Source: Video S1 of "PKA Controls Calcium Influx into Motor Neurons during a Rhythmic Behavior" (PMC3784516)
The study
The authors ask how cAMP signalling acts in the GABAergic motor neurons AVL and DVB during the defecation motor program of C. elegans, a behaviour that repeats about every 50 s and consists of posterior body wall (pBoc), anterior body wall (aBoc) and enteric muscle (Exp) contractions. They combine behavioural scoring with calcium imaging in live worms.

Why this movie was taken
It is the wild-type reference for the calcium imaging. The strain is unc-13(s69); vjIs58, a young adult. unc-13(s69) nearly paralyses the worm for imaging without stopping the defecation cycle, though cycles are longer (about 78 s). vjIs58 expresses the calcium sensor GCaMP3 (green, brighter when calcium rises) in AVL and DVB; the tail is filmed, where DVB contacts the enteric muscles. Structures are not labelled in the frames. Single panel, widefield fluorescence, 40× oil objective, 4 frames per second; the printed clock runs from 37.3 to 52.3 s, about 15 s. No scale bar.

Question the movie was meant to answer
Does GCaMP3 fluorescence in DVB change during a defecation cycle, and if so where, and when relative to the visible movements?

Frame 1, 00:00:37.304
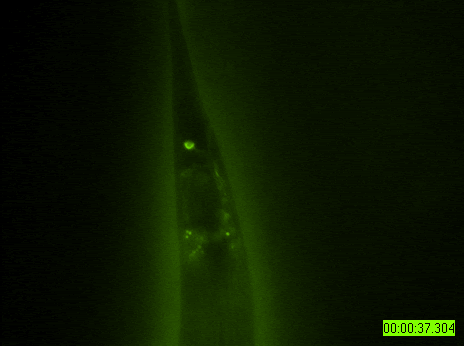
The tail houses the output end of a rhythmic gut circuit. In work elsewhere, IP3-receptor-driven calcium oscillations in the intestine set the rhythm, and the intestine triggers pBoc directly by signalling to body wall muscle. A few seconds later, its neuropeptide NLP-40 activates the receptor AEX-2 on AVL and DVB, which couples to Gs and cAMP. These neurons then release GABA, which here excites: it opens the cation channel EXP-1 on the enteric muscles, and they contract to expel gut contents. GCaMP3 asks whether calcium rises in DVB before that contraction, and whether it does so in the soma, the process or both.

The tail tapers posteriorly to a thin tip. One compact cell with a brighter rim and dimmer centre lies in the tail behind the rectal region; it is probably the DVB soma, with the sensor sparse in its nucleus. A faint streak along one body side, toward the head from this cell, may be the DVB process. The puncta farther forward could be varicosities, but some are probably autofluorescent granules at the end of the intestine.

The process region is dim, consistent with a neuron between activations. One frame cannot establish baseline calcium or the phase of the cycle, so this is only the reference for later change.

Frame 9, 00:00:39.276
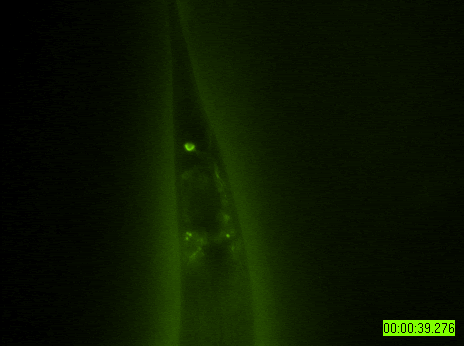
DVB shows no calcium activation yet. GCaMP3 in the probable DVB soma and in the streak along the body side stays near its starting level for about 2 s, so the neuron appears to be waiting for its signal from the intestine.

A faint thread leaves the soma and crosses toward that streak, which strengthens its identification as the DVB process. DVB is known to send its process from a dorsal soma around the rectum to the ventral side, so the streak side is probably ventral. The puncta farther forward also hold steady, which does not settle whether they are varicosities or gut granules.

By the end of the interval, the soma and puncta have shifted very slightly headward together, with no clear change in the spacing between them. This could be the first pull of posterior body wall muscle at the start of pBoc, but a shift this small could equally be drift. If pBoc is starting, it is doing so without a visible DVB calcium rise, as expected if the intestine drives it directly.

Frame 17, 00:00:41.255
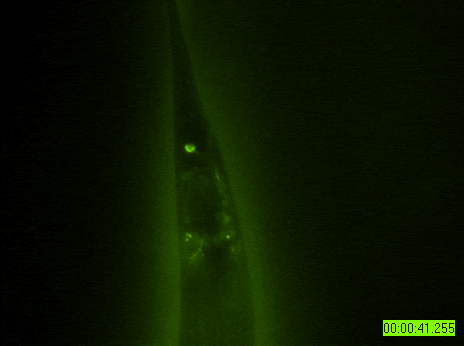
DVB remains quiet for another 2 s. GCaMP3 shows no sustained rise in the soma or along the probable ventral process, and the thread joining them stays faint. The sensor therefore gives no sign that the intestinal signal has reached the neuron, although a calcium change too small for GCaMP3 to resolve could be missed.

The soma and the puncta farther forward creep slightly headward together, by only a fraction of the soma's width, and the spacing between them is essentially kept. A full pBoc should pull the tail headward quickly and visibly shorten the tissue, so the body wall muscle has probably not contracted strongly yet. The creep could be weak early tension or simply drift, which leaves the earlier suggestion of pBoc onset unconfirmed. The dark region framed by the process and puncta, probably rectum and surrounding tissue, keeps its shape, so there is no sign of enteric muscle contraction either.

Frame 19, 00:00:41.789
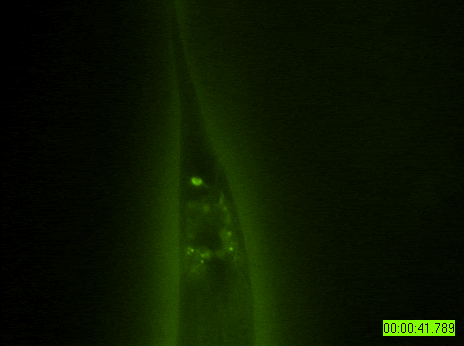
The posterior body wall muscles are now contracting, very probably the start of pBoc. In about half a second the DVB soma is pulled headward by several of its own widths, while the puncta farther forward travel less than half as far, so the distance between them shrinks by roughly a fifth. Drift would move everything equally, so this is real shortening of the tail. The pull quickens toward the end of the interval.

The dark rectal region is squeezed lengthwise with the tissue. This is probably passive, since Exp normally follows pBoc by a few seconds.

DVB shows no clear calcium rise yet. GCaMP3 fills the soma more evenly and the spots around the rectum look more distinct, but compression and a change of focus as the tail moves could explain both. Shortening without a definite DVB signal fits other work in which the intestine drives pBoc directly, without these neurons.

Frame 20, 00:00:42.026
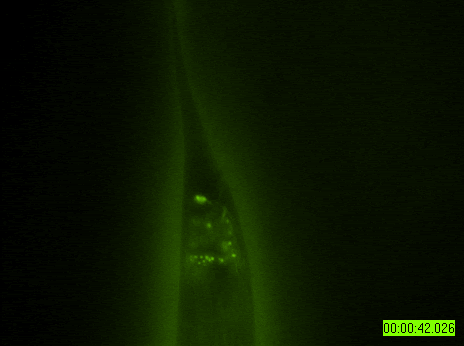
The posterior body wall muscles continue the pBoc stroke. In about a quarter of a second the DVB soma is pulled headward by roughly another one and a half of its own widths, while the row of puncta farther forward moves less than half as far. The soma keeps its distance from the spot just ahead of it, so the shortening falls mostly between that spot and the puncta. There the dark pocket, probably part of the rectal or hindgut lumen, flattens to a thin band. This still looks like passive compression rather than Exp.

The scattered puncta become a tight row of round, separate dots across the body. That arrangement favours autofluorescent granules at the posterior end of the intestine, pressed together and brought into focus, over DVB varicosities.

GCaMP3 in the soma stays about as bright as before, although the cell looks slightly wider. The thread to the ventral streak is easier to trace, but refocusing could explain this. DVB therefore shows no convincing calcium rise during this pull.

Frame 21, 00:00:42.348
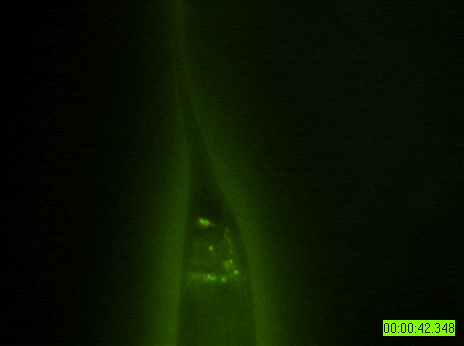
The posterior body wall muscles are still driving the pBoc stroke, and the pull now reaches further forward. Over about 0.3 s the DVB soma travels headward by roughly two of its own widths, at about the same speed as before. The puncta row now covers about three quarters of that distance, where earlier it managed less than half. Tissue near the end of the intestine is therefore being carried along, probably pushing gut contents headward. The soma-to-row distance shrinks only about another tenth, nearly all of it ahead of the single spot. The dark band there has almost closed, still as expected from passive squeezing.

DVB shows no clear calcium rise: GCaMP3 in the soma is no brighter, and the thread and ventral streak stay faint. The beads continuing headward from the streak keep their order along the ventral side and could be varicosities of DVB or AVL, but they do not brighten clearly either. The row blurs as it moves, so small intensity changes there are unreliable.

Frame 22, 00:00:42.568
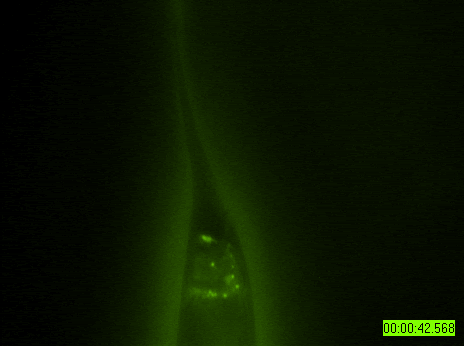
The posterior body wall muscles are still driving pBoc, but the shortening has moved out of the rectal region. Over about 0.2 s the DVB soma, the single spot ahead of it, the ventral beads and the puncta row all travel headward by nearly the same distance, about one and a half soma widths. Earlier the row lagged behind, whereas now the soma-to-row distance barely changes. The rectal region, already compressed, is therefore being carried as a block, and the muscle doing the pulling is probably shortening further forward, beyond the row. The speed is about the same, so the stroke has not yet reached its end.

DVB still gives no sign of activation: GCaMP3 in the soma stays about as bright, and the ventral streak is, if anything, fainter. The dorsal part of the row blurs, probably from a focus change. With its spacing unchanged, the rectal region shows no separate movement that would suggest enteric muscle contraction.

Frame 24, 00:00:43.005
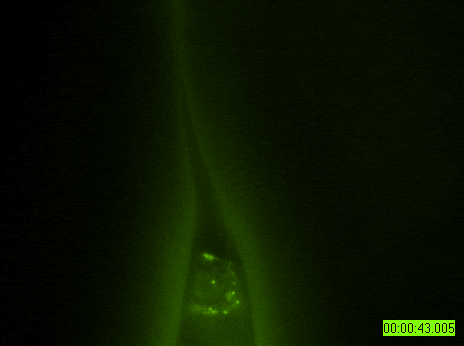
The posterior body wall muscles are still shortening, but the pBoc stroke is slowing toward its peak. The DVB soma travels headward by about one and a half of its own widths, as in the last interval, yet takes twice as long, and the second half of this step is slower than the first. The single spot, ventral beads and puncta row move by almost the same distance. The rectal region is therefore still carried as a block by muscle that is probably shortening further forward.

DVB shows no convincing activation more than a second into pBoc. GCaMP3 in the soma and beads stays near its previous level. The process can now be followed almost continuously from the tapered soma to the ventral streak, which supports its identity, but slower motion and better focus could explain that without a calcium rise. The rectal region's unchanged spacing gives no sign of enteric muscle contraction, consistent with DVB not yet having triggered Exp.

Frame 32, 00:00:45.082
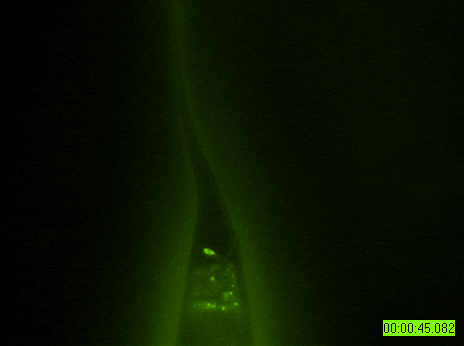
The posterior body wall muscles reach the peak of pBoc and begin to let go. The DVB soma creeps headward until about 43.8 s, pauses, then moves back toward the tail from about 44.1 s, ending slightly behind where it began. The spot and puncta row reverse with it and keep nearly the same spacing, so the rectal region is still carried as a block. The tissue that folded shut early in the stroke has not reopened, and relaxation has probably begun further forward. Nothing yet looks like a separate enteric muscle contraction.

DVB still shows no calcium activation about 3 s after pBoc onset. GCaMP3 in the soma becomes brighter and more compact, mostly between 43.0 and 44.5 s, and then levels off. This only brings it back toward its brightness at rest before pBoc, from which it had dimmed across the stroke, so the soma coming back into focus as the tail slows explains the change better than a rise in calcium. The ventral process stays at or slightly below its resting level, and the beads do not brighten, so the neuron appears to be waiting still.

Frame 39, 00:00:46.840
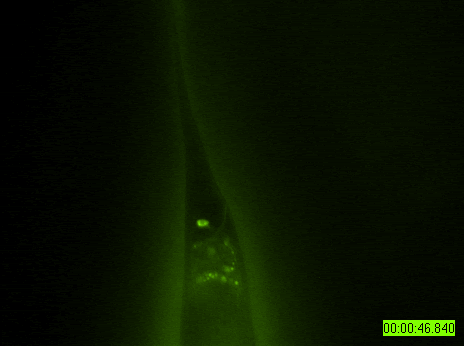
The posterior body wall muscles are now relaxing from pBoc. The DVB soma returns tailward by nearly three of its own widths in 1.8 s, four to five times slower than the fastest part of the stroke, and the kinked body outline beside it straightens. Passive recoil of the cuticle and internal pressure probably help re-extend the tail as muscle tension falls.

The middle of the puncta row keeps pace with the soma, but its ventral end lags, so the row tilts and bows. The rectal region is therefore no longer carried as a strict block. This could be uneven relaxation or rotation of the tail; there is no abrupt squeeze to suggest Exp.

DVB shows no clear calcium transient about 5 s after pBoc began. GCaMP3 in the soma is back at its level before pBoc and does not exceed it, while the cell rounds and its rim separates from the dim centre. The ventral process also sits near its resting level, and the ventral beads stay near their previous level. A faint curved strand tailward of them becomes clearer, but its identity is uncertain.

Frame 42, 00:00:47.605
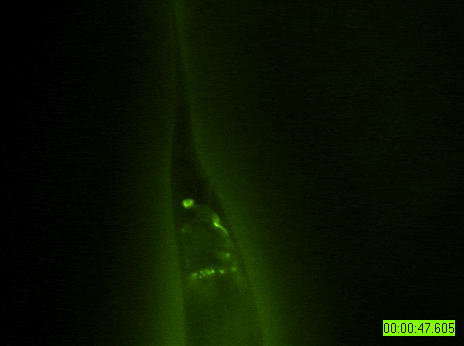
DVB has probably activated, about 6 s after pBoc began. Between 47.26 and 47.61 s, GCaMP3 lights up the ventral process next to the rectum, from a bright spot into a streak running headward, far above the process's earlier level. The soma stays about as bright. A rise confined to the process suggests local calcium entry, probably where DVB contacts the enteric muscles and releases GABA. In other work, intestinal NLP-40 acting through AEX-2 provides this trigger. Tissue movement may have brought the process into focus, but the still-sharp puncta row and the size of the jump make focus alone a poor explanation.

Just before this, by 47.26 s, the rectal region began to lengthen: the soma moves tailward while the row barely shifts, so their spacing grows by nearly a third overall. The row also levels out. This is probably the squeezed rectum re-extending as pBoc relaxes; an early Exp contribution is possible, but no distinct enteric muscle contraction is visible.

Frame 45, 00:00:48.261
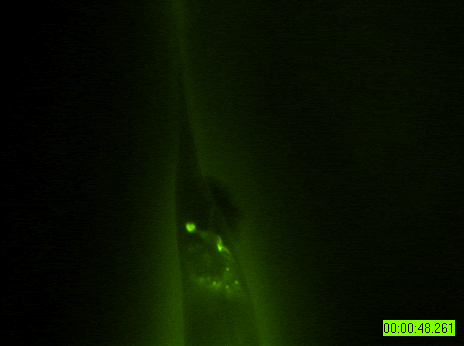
The enteric muscles have now contracted, and the worm has expelled gut contents: this is Exp. Between 48.01 and 48.26 s a dark plume appears outside the body on the process side, probably ejected material displacing the glowing surroundings. It marks the anus, so that side is indeed ventral. In the same step the soma jerks headward by about two of its own widths while the puncta row hardly moves, shortening the rectal region by about a quarter. The row also breaks into scattered dots as the hindgut deforms.

DVB fired first. Its process stayed bright from about 47.6 s through 48.01 s, while the rectal region finished lengthening and then shifted headward as a unit. The GCaMP3 rise therefore leads expulsion by roughly 0.4–1 s, as expected if GABA released there excites the muscles through EXP-1, though timing alone does not prove causation.

The soma responds too, but weakly. By 47.81 s its GCaMP3 is brighter by about a seventh and then holds that level through the squeeze. It rose while the tail was still re-extending, so compression by Exp cannot be the cause; calcium probably rises throughout the cell, although a focus change could contribute. The process stays bright but kinks at expulsion.

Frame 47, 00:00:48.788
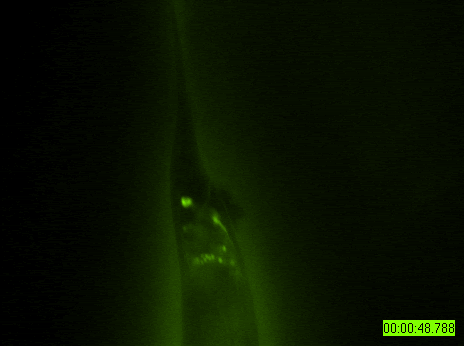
The enteric muscles are probably releasing their Exp squeeze, and the tail is springing back. By 48.58 s the scattered puncta have regrouped into a row across the body while the DVB soma has barely moved, so the hindgut deformation lasts only a fraction of a second. By 48.79 s the soma, ventral process and row shift tailward together by more than two soma widths. The soma-to-row distance stays close to its post-Exp value, so the rectal region has not re-lengthened; recoil or relaxation further forward probably carries it back. The dark plume does not travel with the tail and shrinks, as expected for expelled material dispersing outside, and no second expulsion is visible.

DVB's calcium signal may be past its peak. GCaMP3 in the process is dimmer than at expulsion but still well above its resting level, while the soma stays about as bright. Part of that dimming could come from the kinked process straightening, which spreads its signal along a thin streak.

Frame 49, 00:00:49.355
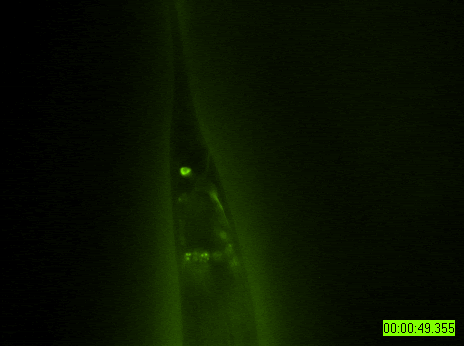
The enteric muscles are now relaxing and the rectal region re-extends, which strengthens the reading that Exp is ending. The DVB soma moves tailward by about three of its own widths, roughly two-thirds of that in the first quarter second, while the puncta row hardly shifts. Their spacing therefore grows by nearly half, more than recovering the quarter lost at expulsion. Elastic recoil, together with residual body wall relaxation after pBoc, probably drives this. The ventral outline near the anus straightens and the plume fades away, with no second expulsion visible.

Calcium in the DVB process is probably falling. GCaMP3 there dims further, even after the kink has straightened, but stays above its resting level. The soma does not dim in step; its bright rim and darker centre are distinct again, so the decline, like the rise, is clearest in the process. Stretching and blur on the ventral side could exaggerate it, so its decay rate cannot be read cleanly from these frames.

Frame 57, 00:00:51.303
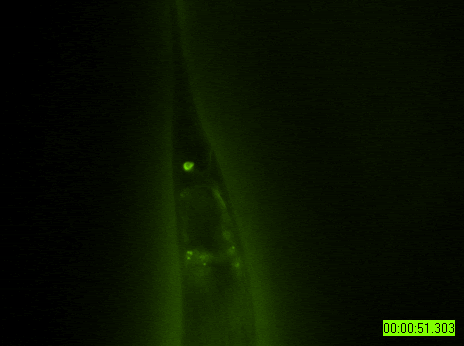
The tail is settling back to rest after Exp. The DVB soma drifts tailward by only about half its own width, mostly before 50.0 s, and the soma-to-row distance grows by only about 5%. The enteric muscles therefore appear to have stopped shortening, with the last slow re-extension probably elastic. The dark rectal pocket stays open, and no second contraction or expulsion is visible.

Calcium in DVB is probably still being cleared, now in both compartments. GCaMP3 along the ventral streak loses roughly three fifths of its remaining signal over these 2 s, mostly in the first second, although the tissue hardly moves, so stretching is a weaker explanation than before. The brightest part of the process is back near its level before the transient, but the streak remains somewhat broader. The soma dims by about 15%, to about its resting level, so its earlier modest brightening was probably a small part of the same transient. Slight defocus, bleaching or slow sensor decay could still contribute. The fall is much slower than the rise, which took a fraction of a second.

A faint arch runs over the tailward end of the pocket between the ventral streak and the dorsal spot, as it did before pBoc. It therefore belongs to the resting anatomy, perhaps the edge of the rectal tissue or a neurite.

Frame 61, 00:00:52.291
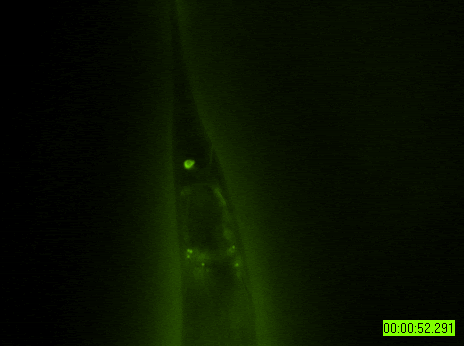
The tail is now mechanically at rest, and the DVB transient is nearly over. Over this last second the DVB soma and the puncta row drift tailward together by a small fraction of a soma width and keep their spacing, so neither the enteric nor the body wall muscles visibly contract. The rectal pocket stays open. The spacing matches that at the start, although the whole region sits about two soma widths headward of its starting place, through a small shift of the worm or leftover body wall tension.

GCaMP3 in the ventral process fades only slightly further. Its brightest part is back at the starting level, but the streak still looks somewhat broader than at the start, so a small residue may remain from calcium clearance or sensor decay. The soma holds steady near its resting brightness.

Across this cycle, the large DVB rise is in the process, with only a modest, briefly later brightening in the soma that is probably part of the same event. The rise begins about 6 s after pBoc starts and precedes expulsion by about 0.4–1 s. That order fits DVB driving Exp but not pBoc, although one cycle shows timing rather than cause. The next activation, expected more than a minute later in this strain, lies outside the recording.

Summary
The C. elegans tail carries out a gut-timed motor sequence. In work elsewhere, the intestine drives pBoc directly by releasing protons, then releases NLP-40, which activates AVL and DVB through AEX-2; AVL also excites DVB through INX-1 gap junctions (PMC9120479). Their GABA excites the enteric muscles through EXP-1.

From 37.3 s to about 41.3 s the tail was nearly still and DVB quiet. By 41.6 s posterior body wall muscles were shortening the tail. They first compressed the rectal region, then carried it headward as a block, peaking near 43.8–44.1 s before relaxing. The probable DVB soma dimmed slightly during the stroke and only regained its resting level afterwards.

Between 47.26 and 47.61 s GCaMP3 brightened more than fourfold over the local background in the DVB process beside the rectum, and the soma followed with a modest rise by 47.81 s. Between 48.01 and 48.26 s the rectal region shortened abruptly and dark material left the anus, marking Exp. The squeeze released between about 48.8 and 49.4 s while the process signal was already falling. By 52.3 s the rectal region had regained its starting length, though it sat about two soma widths headward of its starting place, and the process was close to its resting level.

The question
The movie answers clearly that GCaMP3 fluorescence changes, and largely when and where. The process stays dim before and during pBoc (37.304, 42.026, 45.082), is bright by 47.605, remains bright at expulsion (48.261) and is nearly back to rest by 52.291. The rise begins about 6 s after pBoc onset and roughly 0.4–1 s before visible expulsion, so it follows pBoc and precedes Exp. It is by far the largest in the ventral process. The soma brightens by only about a sixth, holds that level through very different tail postures and then declines over about 2 s, so a real, smaller calcium rise is probable. In the authors' companion unc-25 recording, where no Exp follows, the process brightens first and the soma then rises by more than half while the tail barely moves. Their PKA[DN] recording, however, shows soma brightness varying by about a fifth without a spike, so focus cannot be excluded here. With one cycle, one focal plane, no calcium-insensitive reference and unlabelled cells, neither amplitude nor causation is established, and an AVL contribution to the ventral signal remains possible.

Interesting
1. The process signal falls to half about a second after its peak, close to when the Exp squeeze releases, but a weaker tail lasts about 2 s longer. GABA release may stop once calcium drops below a threshold, or the muscle may relax despite it; sensor decay could account for the tail. The timing is fairly certain, its cause is not. A faster sensor with a reference fluorophore, plus muscle calcium imaging, would test this.

2. pBoc shortening appears to move from the rectal region forward. This could reflect sequential muscle recruitment that pushes contents headward, or simply a stiff, already compressed rectum. I am moderately sure of the movement, less of the mechanism. Calcium imaging across the posterior body wall muscles would distinguish these.

3. The rectal region lengthens just before and during the DVB rise. Stretch or filling might help gate DVB, but the companion aex-2 and PKA[DN] recordings show the region re-lengthening after pBoc with no DVB spike, so re-lengthening alone is not sufficient and passive relaxation coinciding with the NLP-40 signal is more likely. Comparing DVB timing in fed and empty-gut worms, in mechanosensory-channel mutants, or with pBoc blocked would test for a smaller contribution.

